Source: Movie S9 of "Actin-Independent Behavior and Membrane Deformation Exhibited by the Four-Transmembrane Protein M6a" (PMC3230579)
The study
The authors express M6a, a very hydrophobic membrane protein abundant in the nervous system, in cultured cells. They examine its effects on cell shape and how M6a molecules move in the membrane.

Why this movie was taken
It belongs to the live fluorescence work on M6a behaviour, which mainly used thin, spread Xenopus XTC cells; the caption does not name the cell line, so XTC is likely but not certain. There are two panels, with no drug treatment mentioned. Left: M6a tagged with GFP (green) and actin tagged with RFP (red), one image every 10 s. Right: M6a tagged with GFP (green) and tubulin, the microtubule protein, tagged with RFP (red), one image every 20 s. Each panel has its own counter at upper right, apparently in seconds: left 0 to 290, right about 9 to 369, so the panels do not share one clock. Scale bar 5 µm.

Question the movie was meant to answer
How do the distribution and movement of M6a compare with those of actin and of microtubules in the same living cell?

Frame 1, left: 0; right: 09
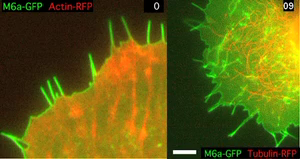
These cells carry M6a, a four-transmembrane protein of the proteolipid family, in a membrane supported by two internal polymer systems. Actin turns over quickly near the edge, pushing it outward and normally forming the bundled core of filopodia, while its contractile bundles brace the cell against the substrate. Microtubules grow and shrink outward from the cell centre and carry membrane traffic. M6a could be tied to either polymer or move mainly with the membrane, and filming it beside each one tests this.

At the start, M6a outlines the cell margin and strongly marks slender protrusions a few micrometres long. In the actin-labelled cell, these are mostly straight and stand out from a smooth edge, with little actin signal visible along them. Actin instead fills the cell body as patches and long bundles, probably stress fibres. The spikes may still hold thin actin cores masked by strong M6a signal, and a membrane tube looks brighter than a flat sheet even without enrichment.

In the tubulin-labelled cell, curving microtubules crowd the interior and mostly stop short of the M6a-rich, spiky margin. M6a also marks internal spots and streaks, possibly vesicles or surface folds. One frame cannot distinguish growing filopodia from retraction fibres.

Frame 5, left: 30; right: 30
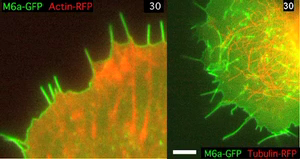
The actin-labelled cell pushes a thin sheet outward between two neighbouring spikes, filling a notch in its margin. Most of the advance, roughly 2 µm if the scale bar applies here, occurs within the first 10 s, then slows. Actin fills the new sheet early, consistent with rapid polymerisation. Later its brightest zone lies slightly behind the edge, perhaps through rearward flow or thinning of the front.

M6a marks the new edge weakly but stays bright on the adjoining spike, whose lower part the advancing sheet absorbs. M6a therefore does not simply mirror local actin abundance. That spike later extends and tilts outward, while others lengthen or shorten by under about 1 µm, so at least some spikes are dynamic rather than passive retraction fibres. The stress fibres barely change.

Over its single 20 s step, the tubulin-labelled cell changes its M6a-rich spikes more: one lengthens markedly, and the forked protrusion is replaced by a long one nearly parallel to the margin. Microtubules largely keep their interior arrangement and do not visibly enter these spikes, making direct microtubule pushing unlikely.

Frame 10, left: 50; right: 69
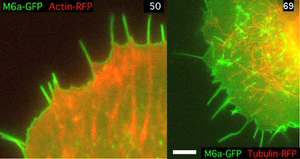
M6a-rich spikes now act as fast filopodia. In the actin-labelled cell, three grow about 2 µm in 20 s, while the outermost shortens slightly and another swings more upright. A rate near 0.1 µm/s fits actin assembling at filopodial tips, and M6a covers the new length within one 10 s image, as expected if it flows in with the membrane or binds there quickly. Little actin-RFP shows in the spikes, so a core remains inferred. At the far end of the margin, a thick forked protrusion closes the open loop between its two M6a-rich roots, so protrusions may fuse as well as grow. Between spikes, a shallow notch straightens into an actin-rich front with weak M6a, then turns finely ruffled. The stress fibres barely change.

In the tubulin-labelled cell, a lone spike lengthens from about 4.5 to 7 µm, short teeth reach a few µm, a looped protrusion collapses into a tuft, and a long spike bends sideways. A thin sheet spreads over a spiky part of the margin, leaving it smoother and perhaps absorbing the spikes there. Microtubules still enter no spikes visibly, though a few reach near this margin, so their slower rearrangement does not track M6a.

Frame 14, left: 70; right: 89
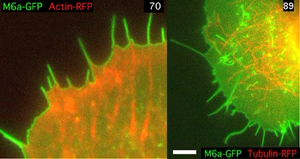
The finely ruffled front of the actin-labelled cell now gives rise to new filopodia. Two small bumps become stubs within 10 s and reach roughly 2 µm by 20 s, so they start from the edge rather than being left behind by retraction. Actin is plentiful beneath them, and bundling of edge filaments probably drives their growth. M6a marks the stubs from their first appearance, but whether it helps start them is not shown. In the nearby cluster, one spike straightens and lengthens while an actin-rich sheet fills in around the spike bases. The sheet that advanced earlier retreats slightly, its edge becoming a deeper curve.

In the tubulin-labelled cell, one long spike swings and another curls at its tip, suggesting flexible, weakly anchored shafts. A straight M6a streak now runs inward from the margin over the cell, probably a folded-back or upper-surface protrusion, favouring surface structures over vesicles for some streaks. Microtubules shift modestly inside but do not visibly enter the spikes.

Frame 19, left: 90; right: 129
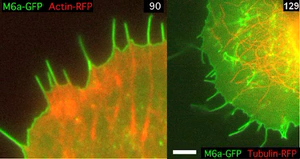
Neighbouring filopodia in the actin-labelled cell now join from the tip down as others grow. A short spike lengthens until its tip meets the shaft of the longer one beside it at 80 s, enclosing a narrow slit. By 90 s the slit has closed and M6a is brightest at the joint, probably because membranes stack there. Contact at the tip first fits membrane adhesion or coalescing actin cores; in fibroblasts, filopodial bundles merge like a zipper once their tips touch (PMC7296148). Sheet rising in the slit could help close it. A recent stub and the outermost spike of its cluster lengthen by about 1.7 and 2.5 µm, over a sheet whose actin patch brightens, probably as local assembly feeds them. Farther spikes change by under 1 µm.

In the tubulin-labelled cell, the inward M6a streak swings about its base at the margin and then largely disappears, strengthening the case for an upper-surface protrusion. Long spikes blur and dim, probably leaving focus rather than losing M6a, so they wave free of the substrate. Teeth on the margin lengthen to about 2 µm. One microtubule now clearly reaches the margin near a spike base without visibly entering it, possibly newly grown or previously hidden by the streak.

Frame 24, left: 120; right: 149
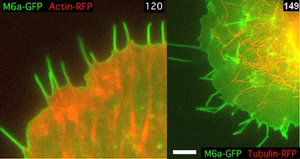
The actin-labelled cell's margin absorbs and makes filopodia side by side. The zipped spike base loses its bright M6a within 10 s as an actin-rich sheet fills around it, probably because stacked membrane flattens out. A bump then appears beside it and becomes a stub of about 2 µm in the last 10 s. In the cluster, the shorter spike lengthens and joins its neighbour partway up, leaving separate bases. Joining well above the sheet favours membrane adhesion or merging cores over sheet filling here. Meanwhile, two distant spikes shorten by 1 to 2 µm. A ruffled stretch of margin bulges outward and smooths over fresh actin, while the big actin patch breaks up and drifts inward, suggesting turnover with rearward flow.

In the tubulin-labelled cell, a blurred long spike sharpens and a second appears alongside, supporting movement through focus. Two other spikes now meet near their tips. Microtubules shift inside, still without visibly entering spikes.

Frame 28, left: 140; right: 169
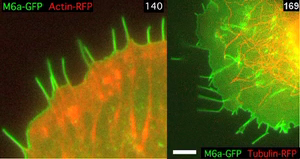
The actin-labelled cell extends its sheet and its filopodia together. The stub born in the last interval roughly doubles, from about 2 to 4 µm, with more than half the gain in the first 10 s, and its tip nears the longer neighbour. M6a covers all the new length. The sharp step in the margin fills with an actin-rich sheet in the second half, while the curve beside the stub advances and ruffles. Behind this front, one actin patch dims and moves about 1 µm inward, keeping the 0.04 µm/s or so it has shown since 70 s. A broader patch near the filopodial cluster creeps only about 0.3 µm in these 20 s but has also moved inward since 60 s. This shared direction supports rearward flow of the actin network. The joined cluster pair closes further toward its bases, by zipping or by the sheet rising between them. Farther spikes gain or lose about 1 µm.

In the tubulin-labelled cell, the spikes that met at their tips now lie apart, so contact need not mean fusion. M6a streaks appear across the cell, one reaching the margin, probably surface protrusions coming into focus. The margin bulges outward near the long, blurring spikes. Microtubules rearrange inside without visibly following these changes.

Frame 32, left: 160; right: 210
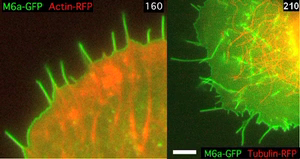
In the actin-labelled cell, filopodia finish merging while the sheet advances between them. The recent stub and its longer neighbour meet at their tips by 150 s, leaving a thin wedge toward their bases, and form one thick, M6a-bright spike by 160 s. The cluster pair also becomes one spike, about 1 µm shorter. Fine actin strands now run about 4 µm into the cell from two spike bases, in line with the shafts and without matching M6a, so they are probably roots of filopodial actin cores. One distant spike has shortened from about 6.6 to 3.3 µm since 70 s, a steady 0.04 µm/s that resembles the inward drift of actin patches; rearward flow of its core during a pause in tip assembly would do this. The step in the margin fills mainly in the first 10 s, and two small stubs then rise, marked by M6a at once. The actin patch nearest the merged spike brightens and becomes the largest.

In the tubulin-labelled cell, an isolated M6a segment proves to be part of a long spike that crosses the margin and continues inward as a kinked streak. Another long spike swings from beyond the margin to lie largely over the cell. Some protrusions therefore probably root on the upper surface. Short teeth multiply along the margin and the forked spike spreads. Microtubules shift slightly; one ends near a streak, perhaps by chance overlap, and none visibly enters a spike.

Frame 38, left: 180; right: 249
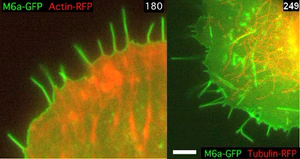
The actin-labelled cell turns margin bumps into filopodia while existing ones keep growing. The small bump beside the largest actin patch becomes a spike roughly 3 to 4 µm long over 20 s, carrying M6a along its visible length. Three neighbouring spikes lengthen by about 1 to 2 µm, one bending as it grows. The other new stub lengthens, leans over and touches its neighbour partway up the shaft within the first 10 s, leaving an open triangle between their bases; by 180 s the two form a crooked, forked tuft. That argues for sideways contact between shafts rather than joining from the base. Between the tuft and the patch, the margin that had just filled draws back by about 2 µm into a concave bay, so advance and retreat alternate locally. The actin patch spreads slightly, but stress fibres barely change.

In the tubulin-labelled cell, the kinked inward streak disappears by 229 s while the outer spike remains, so the two may have been separate overlapping protrusions, weakening the earlier single-spike reading. A new M6a streak lies parallel to a microtubule, first slightly offset and then overlapping. This could be contact or projection of an upper-surface protrusion. Another inward streak appears without such a partner, so M6a streaks do not generally follow microtubules.

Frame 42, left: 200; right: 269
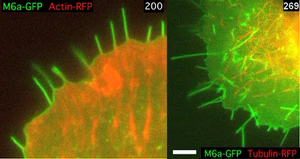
The actin-labelled cell closes the crooked tuft into one spike. Its two M6a-rich arms open into a clear Y in the first 10 s, then meet by 200 s, so neighbouring shafts can part and rejoin before merging, as adhesion or core bundling would allow. The sheet around the largest actin patch advances about 1 µm, swallowing spike bases, while the bay between patch and tuft deepens by about 1 µm. The patch hollows on its margin-facing side as a smaller one moves inward and fades, probably local disassembly with rearward flow; M6a shows no matching change. The thick protrusion at the far end of the margin has shortened from about 7 to 4 µm since 120 s, again near 0.04 µm/s. The spike near the patch blurs, probably lifting off the substrate.

In the tubulin-labelled cell, the longest outer spike again runs unbroken across the margin onto the cell, which revives the single upper-surface protrusion reading I had weakened. Its outer tip has stayed within about 0.2 µm since 169 s, so that end is probably stuck to the substrate. The M6a streak that paralleled a microtubule straightens and changes its line, so that pairing was probably chance overlap. One arm of the forked spike swings sharply. Microtubules rearrange inside but none visibly enters a spike.

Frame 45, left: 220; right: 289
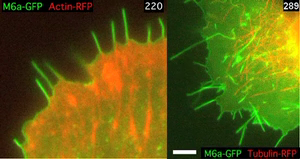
The actin-labelled cell completes the merger: the club-like tip of the joined spike resolves within 10 s into one straight, longer shaft. Its lower part now shows actin-RFP along the M6a, which adds to the inward actin strands as a sign of an actin core, though overlap from the sheet could contribute. By 220 s its base widens into sheet and its tip blurs while its neighbour sharpens, probably because both move through focus. The long spike beside the largest actin patch fades almost completely, by lifting out of focus or retracting, and M6a brightens in the corner of the bay below it. A compact actin patch about 2 µm long emerges behind the merged cluster, mostly in the second 10 s, and the largest patch loses its hollow. Local actin assembly or gathering could do this, and M6a shows no matching patches. Farther down the margin, a small lobe of sheet bulges outward.

In the tubulin-labelled cell, the longest spike now bends sharply near the margin and ends in a hook over the cell. This continuous bent shaft strengthens the single upper-surface protrusion reading. The forked spike gives way to a splayed cluster and short teeth sharpen nearby, while microtubules shift inside and none visibly enters a spike.

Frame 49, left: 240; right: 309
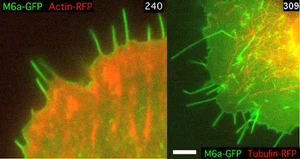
The actin-labelled cell advances its sheet over spike bases while starting another filopodium. At 230 s the margin fills around the merged cluster, and by 240 s its two main spikes emerge from farther out, with an actin band just behind the new edge. Spike shortening here is therefore partly burial by sheet. M6a still follows the exposed shafts and shows no matching band. In the second 10 s a new M6a-lined stub of about 1.5 µm rises from the small lobe. The compact actin patch moves about 0.9 µm inward in 20 s and grows an inward tail that separates into a spot, so rearward flow of the actin network is likely here too. M6a in the corner of the bay, where two margin segments meet, is brightest at 230 s and stays bright, perhaps as a membrane fold.

In the tubulin-labelled cell, the long shaft's hook opens into one sharp kink while its outer tip barely moves, so the part over the cell is the freer end. Nearby spikes and a tooth lengthen by 1 to 2 µm, and the splayed cluster draws together. Microtubules rearrange inside without visibly entering these spikes.

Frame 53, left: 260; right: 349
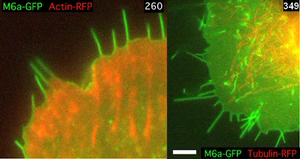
The actin-labelled cell grows its newest filopodium while its actin patches disperse. The stub on the small lobe gains about 1.5 µm in each 10 s, roughly 0.14 µm/s, a steady pace consistent with tip polymerisation; M6a lines all the new length. Meanwhile the largest and compact actin patches dim and fragment, the compact one still moving about 0.9 µm inward, and actin brightens behind the lower margin, so local assembly probably shifts there. The steep shoulder draws back slightly and M6a brightens along it, perhaps as membrane folds or lifts. By 260 s a narrow actin band appears just inside this M6a rim, so assembly is probably restarting there.

In the tubulin-labelled cell, the long kinked spike persists at 329 s, but by 349 s only its outer end remains visible, with the tip unmoved. The same end looked detached at 169 and 189 s and then rejoined a shaft, so loss of focus is likelier than retraction or breakage. The hooked spike bends sharply, then leaves a short curved base and a separate spot, while its neighbour straightens and extends about 2 to 3 µm. One inner M6a streak stays aligned with a microtubule's end at 329 and 349 s, so contact is possible there, but the spikes change without visible microtubule entry.

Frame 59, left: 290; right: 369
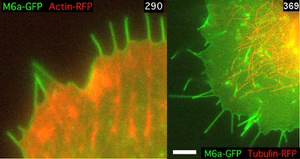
The actin-labelled cell gathers its filopodia by their tips while actin assembly shifts to the steep shoulder. The newest filopodium keeps growing at about 0.14 µm/s until its tip meets its neighbour's by 290 s, leaving an open triangle between separate bases. The two outer shafts converge at their ends at 270 s, and only one can be resolved from 280 s. Contact therefore starts distally, favouring membrane adhesion or core bundling over sheet filling. An actin-rich wedge fills the shoulder, mostly after 270 s, and its edge re-advances; M6a there thins to a narrow rim, consistent with a fold flattening. M6a forms no wedge but lines every lengthening shaft. One distant spike shortens as two lengthen by 1.5 to 2 µm, and the protrusion at the far end of the margin regrows from about 3 to 5 µm, reversing its long retreat.

In the tubulin-labelled cell, microtubules sharpen while many inner M6a streaks fade, probably a focus change showing that the two lie at different heights. This weakens the possible microtubule contact noted earlier. One tooth gains about 2 µm without visible microtubule entry. Overall, M6a follows protruding membrane, with filopodial actin cores supported by the inward strands but seldom resolved in the shafts.

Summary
Actin polymerises and contracts beneath the membrane, microtubules fill the interior, and M6a marks the membrane, especially slender protrusions. In the actin-labelled cell, M6a lines filopodia from the start. A sheet advances between them by 10 s, and new stubs rise from an actin-rich margin by 70 s. Neighbours meet near their tips and merge by 90, 160 and 200 s, and more tips converge by 290 s. Filopodia grow at about 0.1 to 0.15 µm/s but shorten at a steady 0.04 µm/s or so. Actin patches form, drift inward at about 0.02 to 0.05 µm/s and disperse, so filopodial retreat resembles rearward actin flow with tip assembly paused. The sheet also retreats, opening a bay in the margin from 180 s that an actin wedge begins to refill by 290 s. Stress fibres mostly persist, though an actin focus links two of them from about 120 to 230 s. Fine actin strands run inward from spike bases at 140 to 190 s, supporting actin cores.

In the tubulin-labelled cell, M6a-rich protrusions lengthen, swing and bend from frame to frame. One long shaft appears to cross the margin onto the cell at 210 and from 269 to 329 s, probably on the upper surface, while its outer tip stays fixed from 169 to 369 s. Microtubules rearrange inside without visibly entering spikes.

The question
The movie answers partly. M6a distribution clearly differs from both polymers: it lines margins and filopodia, whereas actin-RFP is strongest in patches and stress fibres (left 0, 160, 220) and microtubules remain mostly interior (right 89, 210, 369). M6a shows no counterpart to the drifting actin patches; its visible changes follow protruding membrane, including new stubs (left 70). Actin and M6a still meet at the advancing edge and probably in filopodia.

Intervals of 10 and 20 s show protrusion movement, not molecular movement. Companion single-molecule movies of this study fill that gap: M6a diffuses over the cell body and along the edge, and keeps moving after latrunculin B has removed the filopodia. Filopodia thus appear to depend on actin while M6a motion largely does not. True enrichment remains untested, because there is no plain membrane marker and a tube looks brighter than a sheet. The polymers were also filmed in separate panels, apparently different cells.

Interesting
First, filopodia meet near their tips before merging (left 80, 150, 170, 290). In fibroblasts, actin bundles zip together once their tips touch (PMC7296148), but M6a might also promote membrane adhesion. Joining is clear; the cause is unknown, and tubulin-cell spikes that met at 149 s later parted. Compare M6a with a membrane marker, and disrupt actin crosslinkers.

Second, protrusions look straighter in the actin-labelled cell and longer and more flexible in the tubulin-labelled cell (right 89, 289). Core thickness, attachment, M6a level or actin-RFP expression could explain this. The contrast is fairly clear, but these are single cells. Test many cells with matched expression, labelling endogenous actin and pulling spikes with optical tweezers.

Third, outer M6a segments appear detached at right 369. For the longest spike, focus loss is likelier than breakage, since the same fixed tip looked isolated at 169 and 189 s and then rejoined its shaft at 210 s. If its tip did stay stuck while the shaft tore, membrane would be left behind; M6a is known to leave transfected COS-7 cells in extracellular vesicles (PMC5575271). Confidence is low. Fast volumetric imaging would show continuity, and assaying the medium for M6a vesicles would test release.

